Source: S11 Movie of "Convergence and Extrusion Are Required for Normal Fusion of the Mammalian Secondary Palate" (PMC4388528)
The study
The authors use confocal live imaging of mouse embryonic palate explants, with drug treatments and genetic experiments, to study how the two secondary palatal shelves fuse and what happens to the epithelium between them (the medial epithelial seam, MES).

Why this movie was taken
It is the drug-treated counterpart of a movie of an explant without the drug. The anterior palate of an E14.5 Lifeact-mRFPruby transgenic mouse, dissected with the shelves recently adhered, is cultured oral surface down in 50 µM blebbistatin, an inhibitor of non-muscle myosin II (NMII), added before imaging. Lifeact labels filamentous actin in all cells (shown in grey; brighter means more signal). Single panel, one optical plane (Z2, 5 µm deep), spinning disk confocal. Stated interval 15 min for 8 h; printed clock 0:00:00 to 7:59:57. The file has 38 frames, about 35 distinct, so some repeat and the time per file frame is not certain. Scale bar 20 µm.

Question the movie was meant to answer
How do the epithelial cells and their filamentous actin behave over time when NMII is inhibited?

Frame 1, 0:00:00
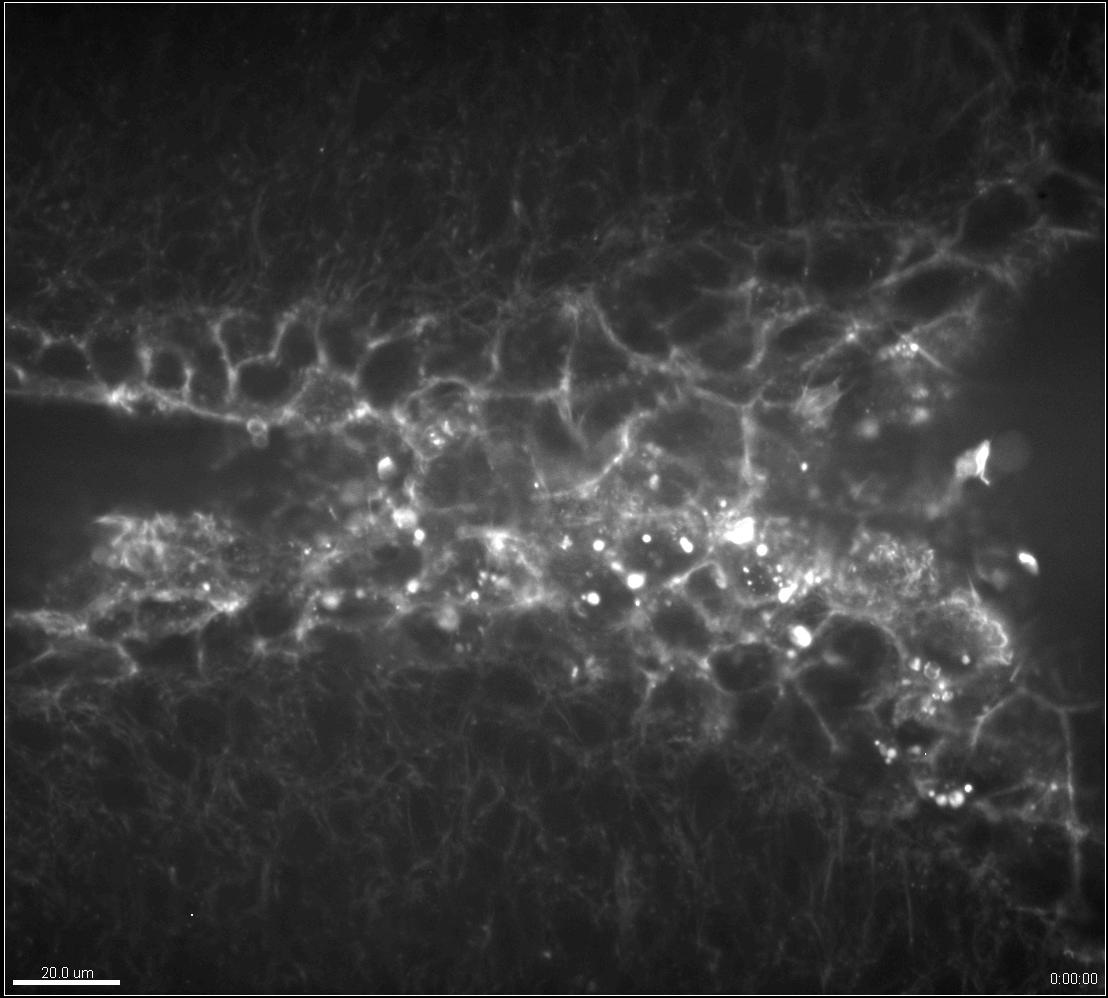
Two palatal shelves have just met, and their covering epithelia are becoming a shared seam. Each shelf has a mesenchymal core, seen here as a dim meshwork of fine actin processes, bordered by epithelial cells outlined by cortical F-actin. The shelves touch across the middle of the field, where cells from the two sides are hard to assign to either shelf, while a gap remains open to one side and the tissue ends in open space on the other.

Normally this seam narrows, breaks up and disappears so that the mesenchyme becomes continuous; cell death, migration and extrusion have all been proposed to remove it. Contractile actomyosin could drive the rearrangement and squeeze cells out, and blebbistatin tests this by blocking NMII's force generation while leaving actin able to assemble.

At this first time point, with drug already present, cells retain cortical actin, and a continuous actin line borders the open gap on one shelf. Lifeact shows that filaments are there, not that they are under tension. Facing it, other cells carry a ruffled actin mesh, probably protrusions or surface folds. Intensely labelled round bodies cluster along the contact; they may be blebs, fragments or dying cells, possibly predating the drug. One frame cannot show whether the seam is stalled.

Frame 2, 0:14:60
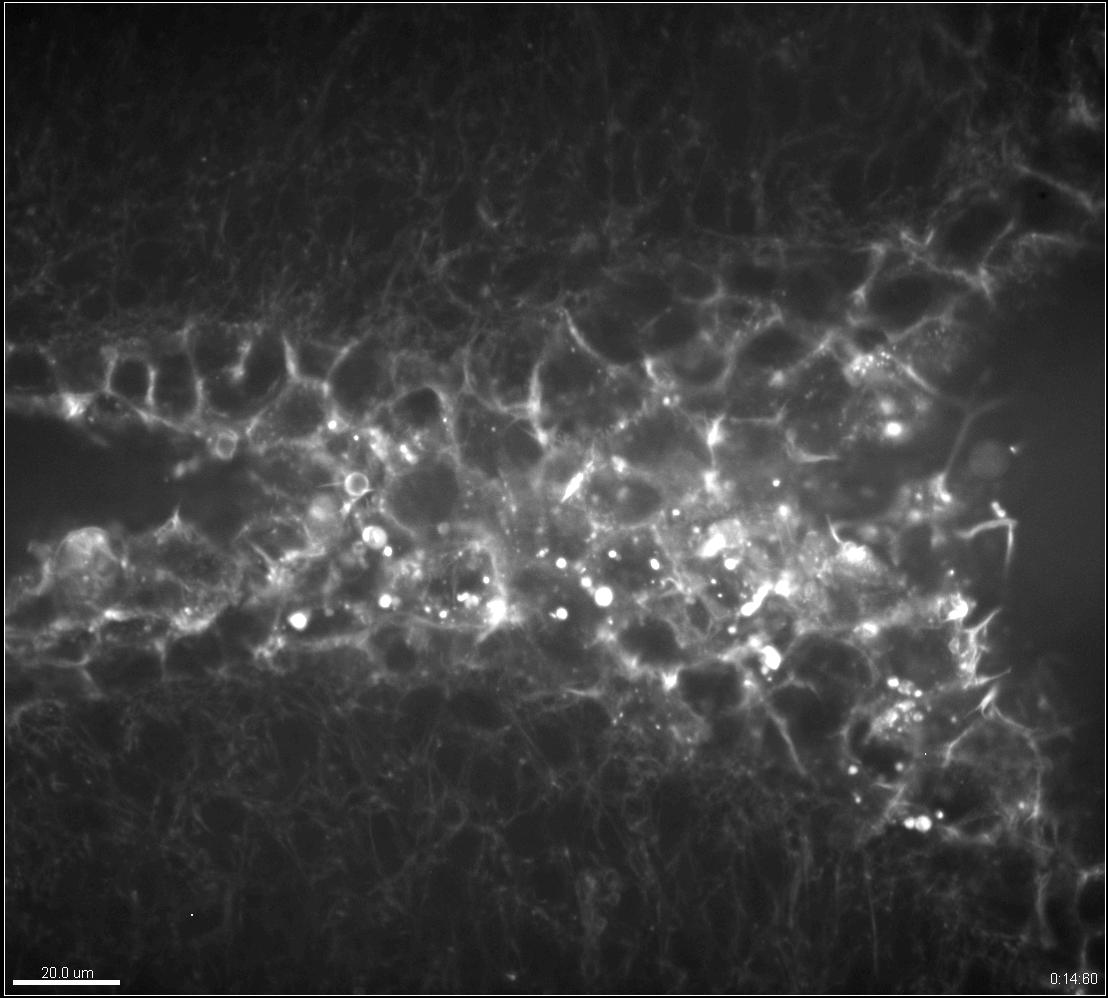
The epithelial cells are reorganising their actin within the first 15 minutes in the drug, while the seam itself stays essentially as wide and as crowded. Along the contact, some long, even junctional lines now appear as short, intense spindles and foci, several at cell corners. At the open end, edge cells carry sharp, branched actin spikes. Actin assembly therefore continues despite NMII inhibition, and in other cells blebbistatin often leaves thin, poorly retracted protrusions, so this is probably a similar response.

The ruffled mesh beside the gap has given way to rounder cell outlines and a pointed process; either the surface remodelled or this single plane now cuts deeper, since the whole explant has also drifted. The gap persists without clear closure.

Many intensely labelled bodies keep their relative positions, so they are not being cleared quickly. Ring-like ones have an actin shell, fitting cell fragments or blebs, but their origin remains uncertain.

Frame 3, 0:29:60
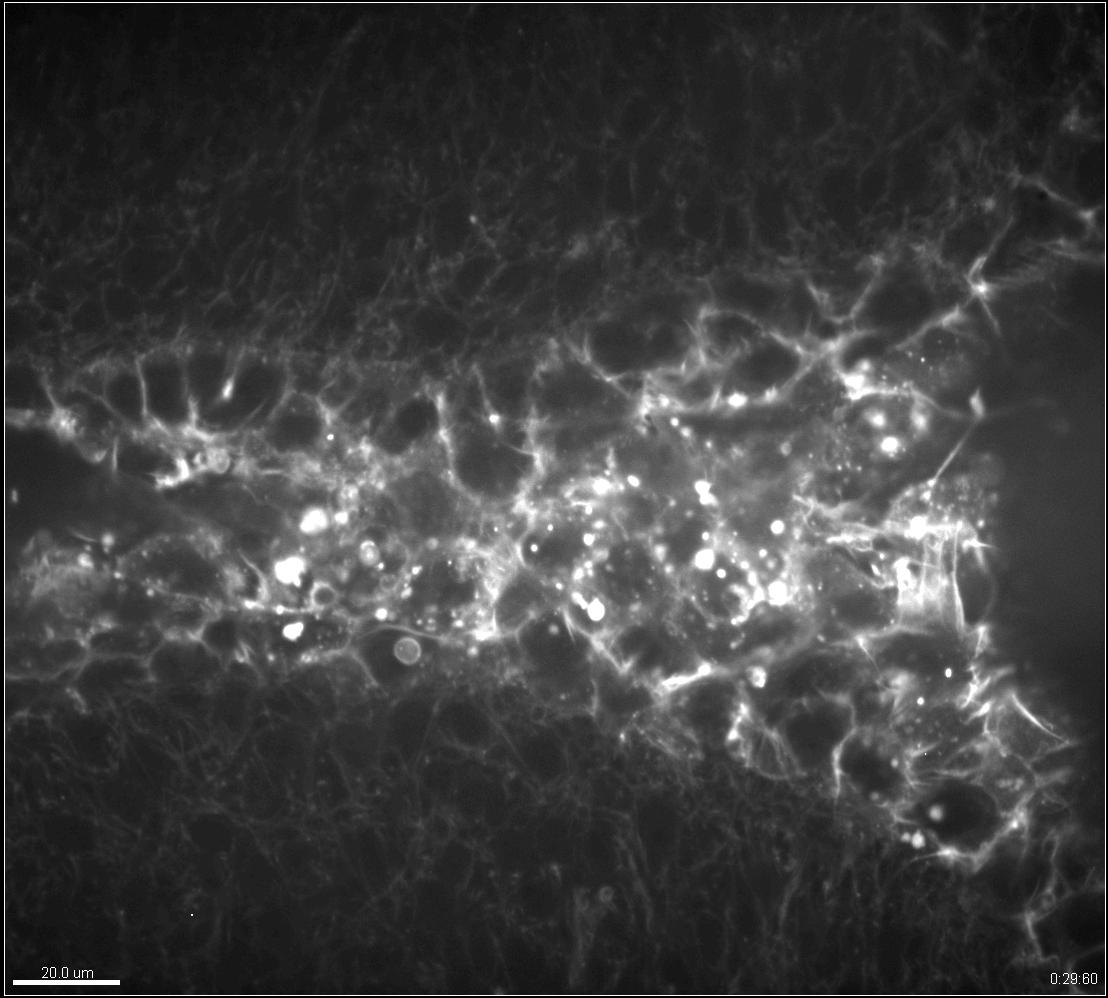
The epithelial cells at the open end are still building actin structures with NMII inhibited. Where the edge carried isolated spikes, a broad actin-rich sheet with nearly parallel ribs now spans neighbouring cells. It resembles a lamella stiffened by filament bundles, so polymerisation and bundling probably drive it, with little myosin pulling to retract it; bundles alone do not show tension. A thin process above it persists in altered form, and a smaller fan of fine fibres appears near the opposite epithelial border.

Inside the seam, cell outlines are redrawn but the band of epithelium keeps about the same width, and the gap stays open. Actin-rich material has gathered along one gap margin, yet the facing surfaces have not clearly sealed. The cells are therefore active without visible net progress in seam removal, though half an hour is too short to call it stalled.

The intensely labelled bodies are more mobile than I suggested: several have regrouped, and a ring-like one now lies at the epithelial border, either moved there or brought into this plane.

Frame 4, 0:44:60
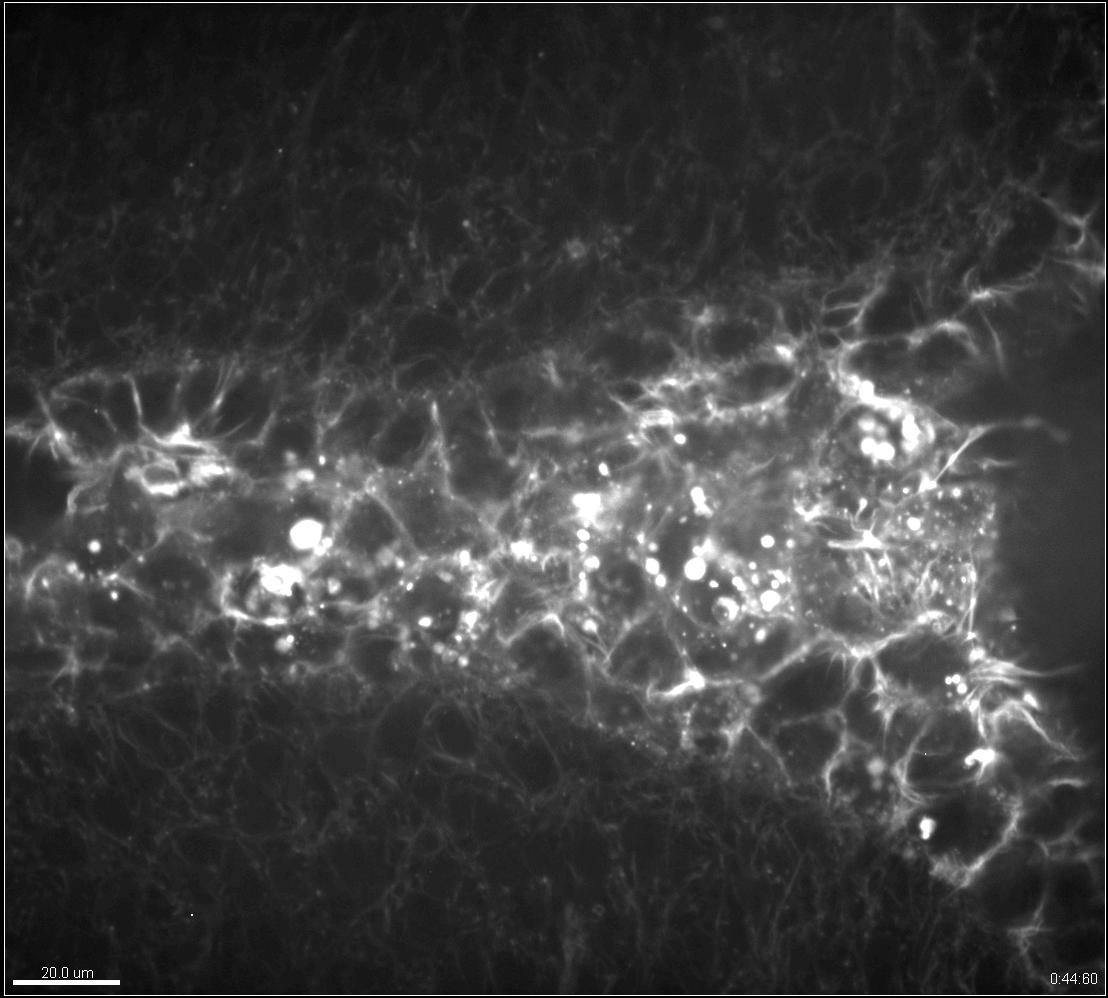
The edge cells are turning over the actin they built: within 15 minutes the ribbed sheet at the open end has split into short, splayed bundles. Such a short life argues against a stable, load-bearing array, and filament disassembly without myosin pulling probably suffices, though the sheet may also have tilted out of the plane. Below it, epithelial cells now share a nearly continuous actin line along their junctions, and their neighbours at the edge extend long spikes into open space, so NMII inhibition has not stopped junctional actin or protrusions from forming.

At the gap, cell borders on one shelf fan in toward a dense actin focus, and beside it a small, still incomplete oval of actin has appeared. Converging cells around such an oval could be a rosette forming around one cell; outlined, actin-containing material filling part of the gap could equally be early local contact, or tissue shifting into the plane. The gap has clearly shrunk, and the narrow part of the band, gap included, has drawn in from about 63 to 50 µm since the start, so the shelves still approach each other in the drug.

Intensely labelled bodies have become more conspicuous inside one rounded outline near the open edge, which fits a fragmenting cell or one holding engulfed debris. The ring-like body at the border is no longer visible.

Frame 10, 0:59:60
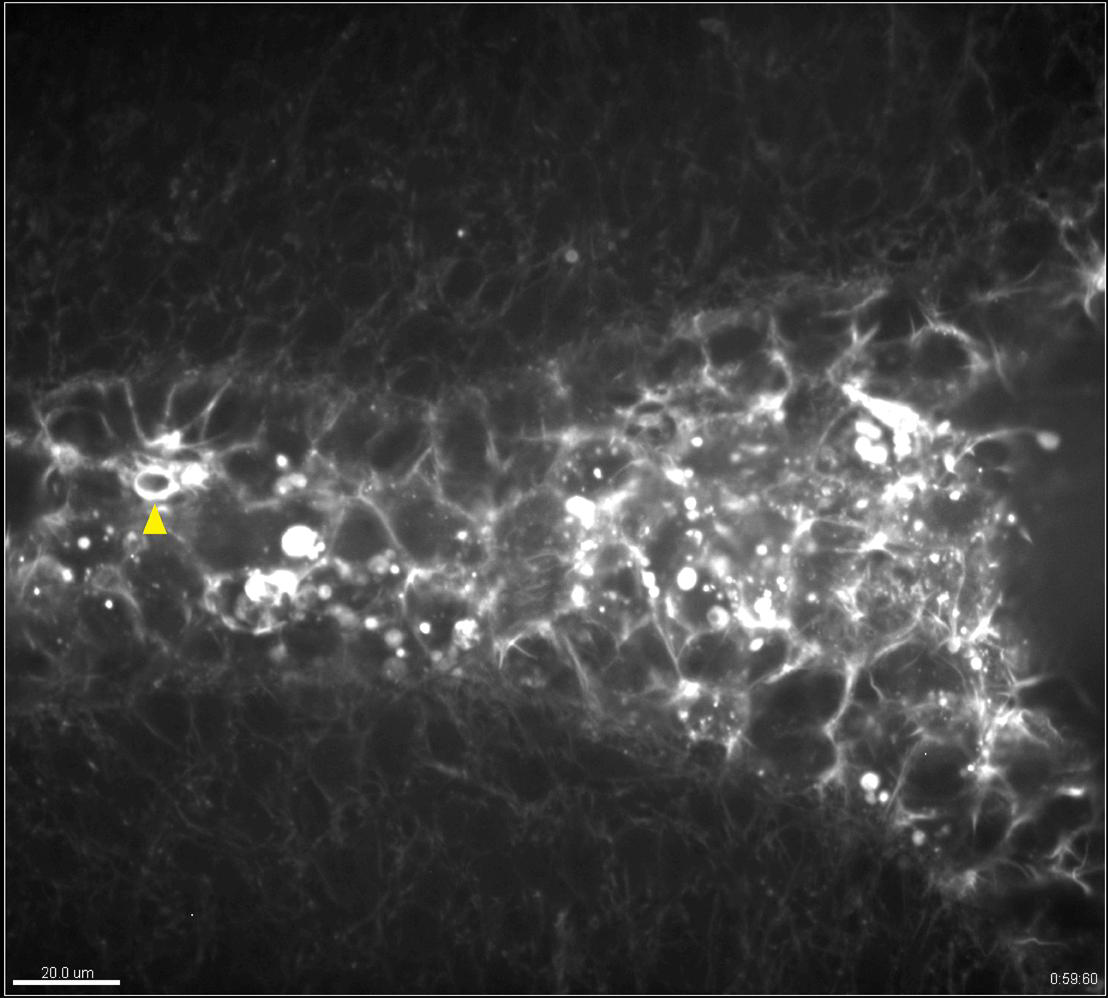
The epithelial cells beside the gap have assembled a compact actin ring at the foot of their fan. The movie's authors coloured six cells of this fan around the oval at 0:44:60 and now mark the ring. What was an incomplete oval is a continuous, intense ring with an opening of about 9 µm², while the flanking borders still converge on the adjacent actin focus. This fits a one-sided multicellular rosette around a cell beginning extrusion better than simple contact between the shelves. In the untreated explant filmed in the same plane, the authors mark similar rosettes and rings as extrusions. Such rings are thought to contract to expel the cell; here the ring shows that the arrangement can form under NMII inhibition, but not that it pulls. Its opening has not yet closed and no cell has left.

At the open end, the splayed bundles have dispersed into a finer mesh, and the thin process persists with a swollen tip, so protrusive actin keeps turning over. The narrow part of the band has slimmed further, from about 50 to 43 µm, with only a small wedge of gap left, but its largest intense bodies remain uncleared.

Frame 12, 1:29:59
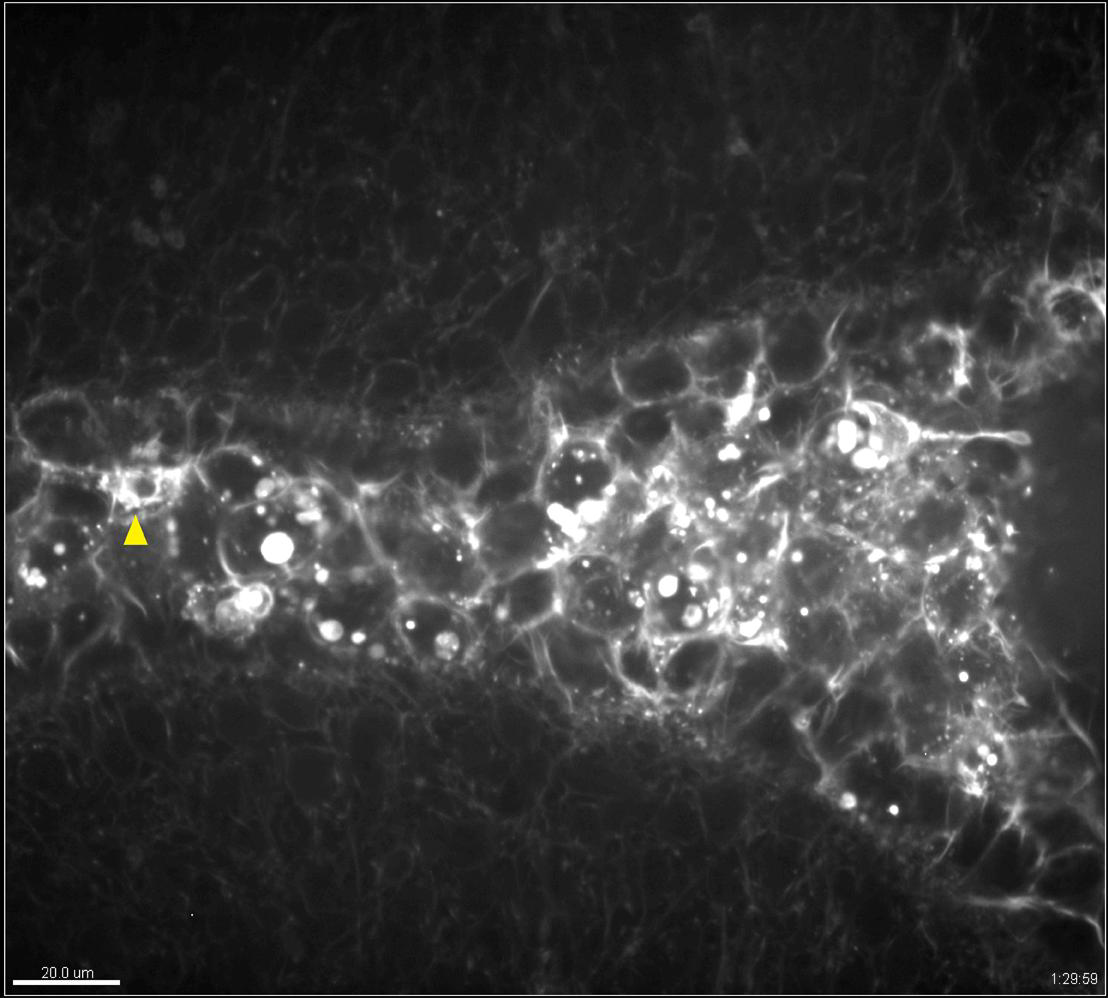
The rosette's actin ring is narrowing as it loosens, which fits a slow extrusion better than an abandoned one. Its opening shrank from about 9 µm² at 0:59:60 to 7 µm² at 1:14:59 and 6 µm² now, while its rim became fainter and uneven and the converging fan relaxed into rounded outlines beside a nearly straight actin line. Without NMII pulling, neighbours could still close in by crawling: in MDCK monolayers a nitro-blebbistatin favoured lamellipodia and sped closure at the basal side, although fewer extrusions succeeded (PMC7810754). The cell's exit is not resolved here, and the ring may partly be slipping out of this plane. Beside it, the last open wedge of the gap has given way to cell outlines, so the shelf surfaces have met here despite the drug.

At the open end, the dense actin cap has opened into a rounded cell outline enclosing several intense bodies, and its tapered end now joins the knob-tipped process, straightened and about 20 µm long. The process therefore probably belongs to this cell, as an unretracted tail. Other seam cells also show bodies inside rounded outlines, which strengthens the case for engulfed debris or fragmentation without separating them. The epithelial band remains unbroken.

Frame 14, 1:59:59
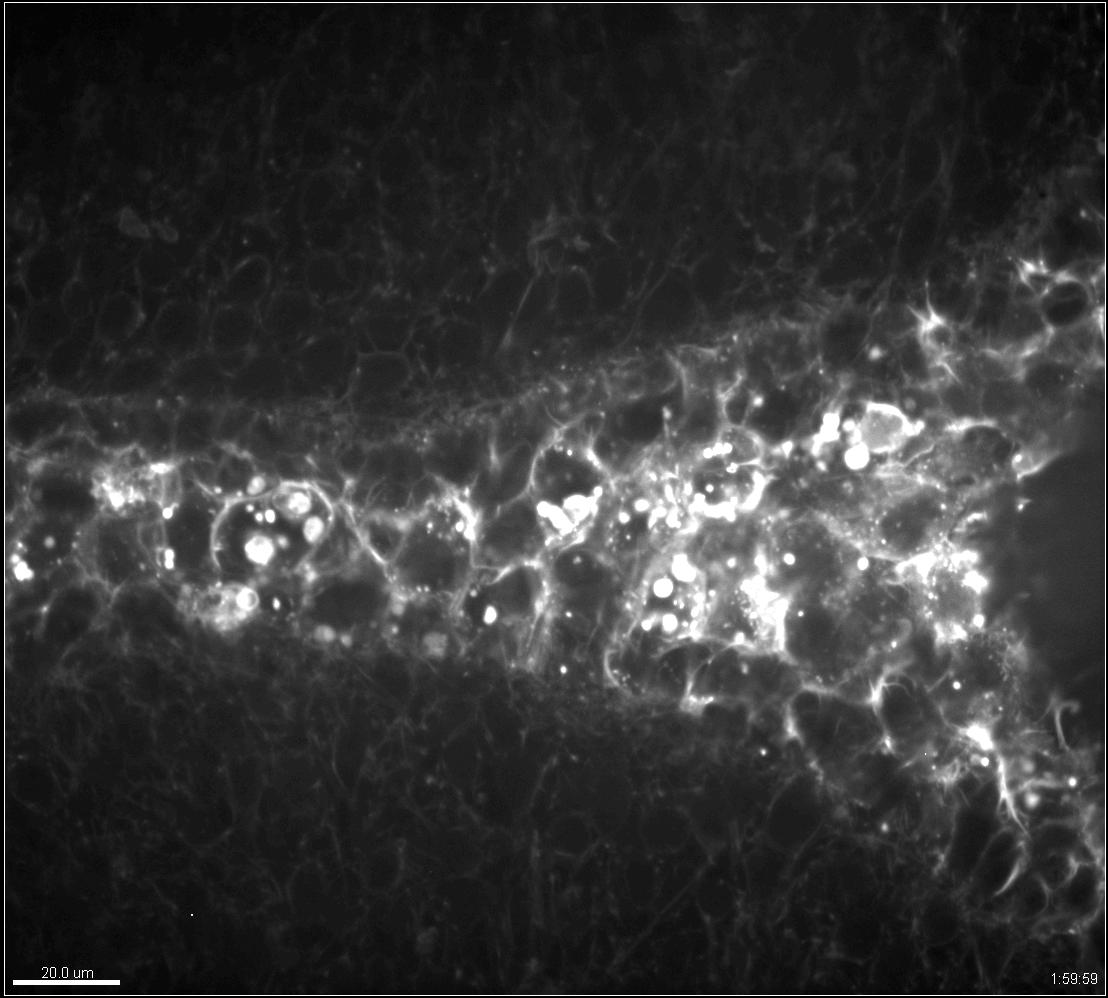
The marked rosette ring has finished closing, or has dissolved, leaving a speckled actin mesh among neighbouring cells. Its opening, about 6 µm² at 1:29:59, was an indistinct 3 µm² at 1:44:59, the last time the authors mark it, and is now gone. The untreated explant's marked extrusion rings also lose their opening and disperse, so the event is probably an extrusion that went ahead under NMII inhibition, by residual myosin activity or by neighbours crawling in. The expelled cell is not seen, so filament disassembly or a shift in plane cannot be excluded. Nearer the open end, another actin shell formed around two intense bodies and was lost within about 30 minutes, so these cells still assemble and dismantle cortical actin quickly.

The tailed cell kept its process at 1:44:59 but now appears compact and tailless, with intense bodies clustered beside it. The process was therefore not permanently unretracted; it withdrew, broke or left the plane.

Elsewhere, a rounded outline about 20 µm across encloses several rearranging bodies, consistent with engulfed debris or fragmentation. Actin builds into dense patches in the central seam and at the open edge. The narrow part of the band has thinned from about 44 to 37 µm over this interval, yet it stays continuous.

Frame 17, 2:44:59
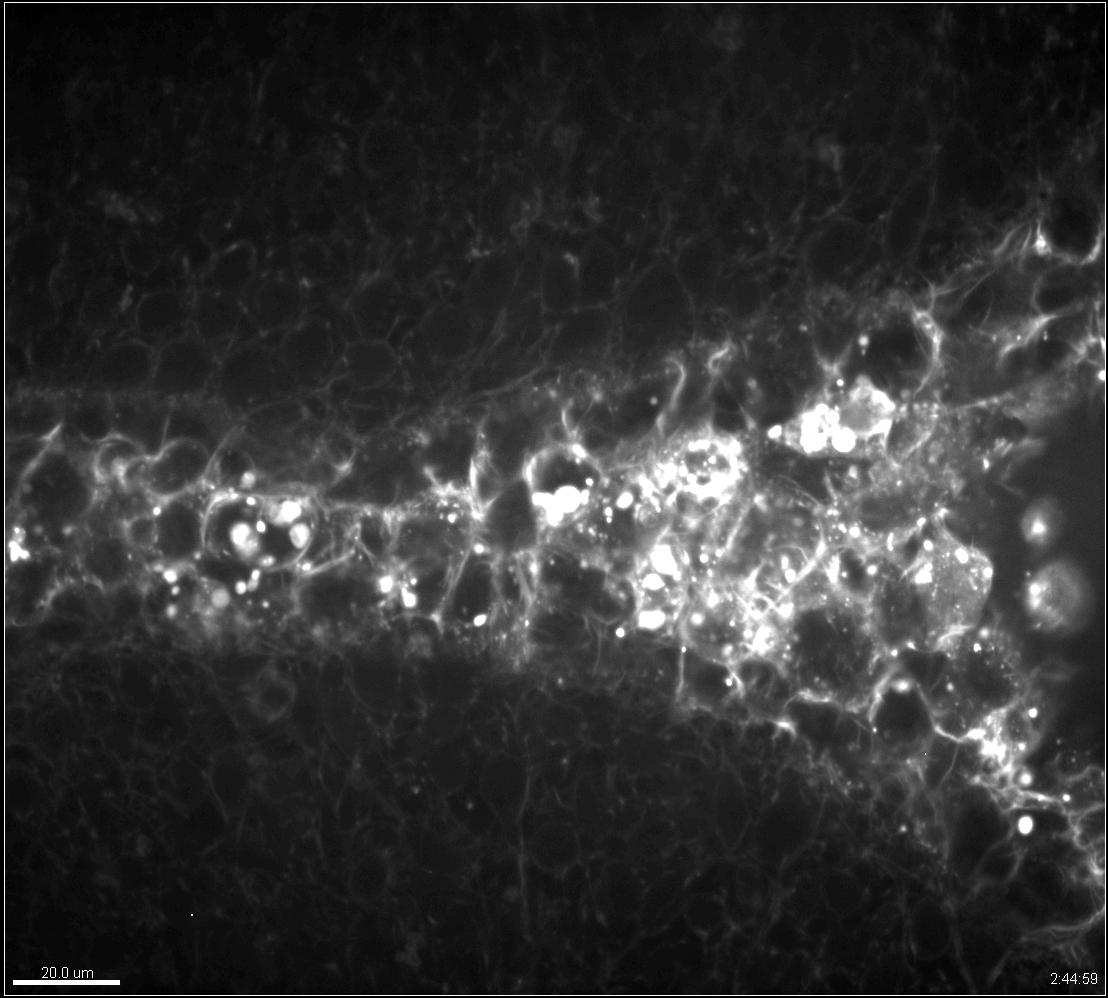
The epithelial cells keep remodelling their actin without removing the seam, and rounded, cell-like bodies now lie in the open space just beyond the edge. Two of these, roughly 8 and 11 µm across, were only a haze at 2:29:59 before becoming distinct. They could be shed cells or large fragments, but neither was seen detaching, so they may have drifted into this plane. They therefore do not show that extrusion works without NMII. Beside them, the speckled edge patch has become a smooth, rounded cell front.

In the central seam, a dense actin patch lasted through 2:29:59, then opened into splayed bundles, consistent with filament turnover rather than sustained contraction. Nearby, actin-rich material has gathered into a compact, lumpy shell, probably around debris or a dying cell.

The formerly tailed cell's intense bodies, which I placed beside it, now share one tapered outline with its paler body, favouring a fragmenting cell or one containing debris. The large rounded outline deeper in the seam still holds its bodies, so clearance remains slow.

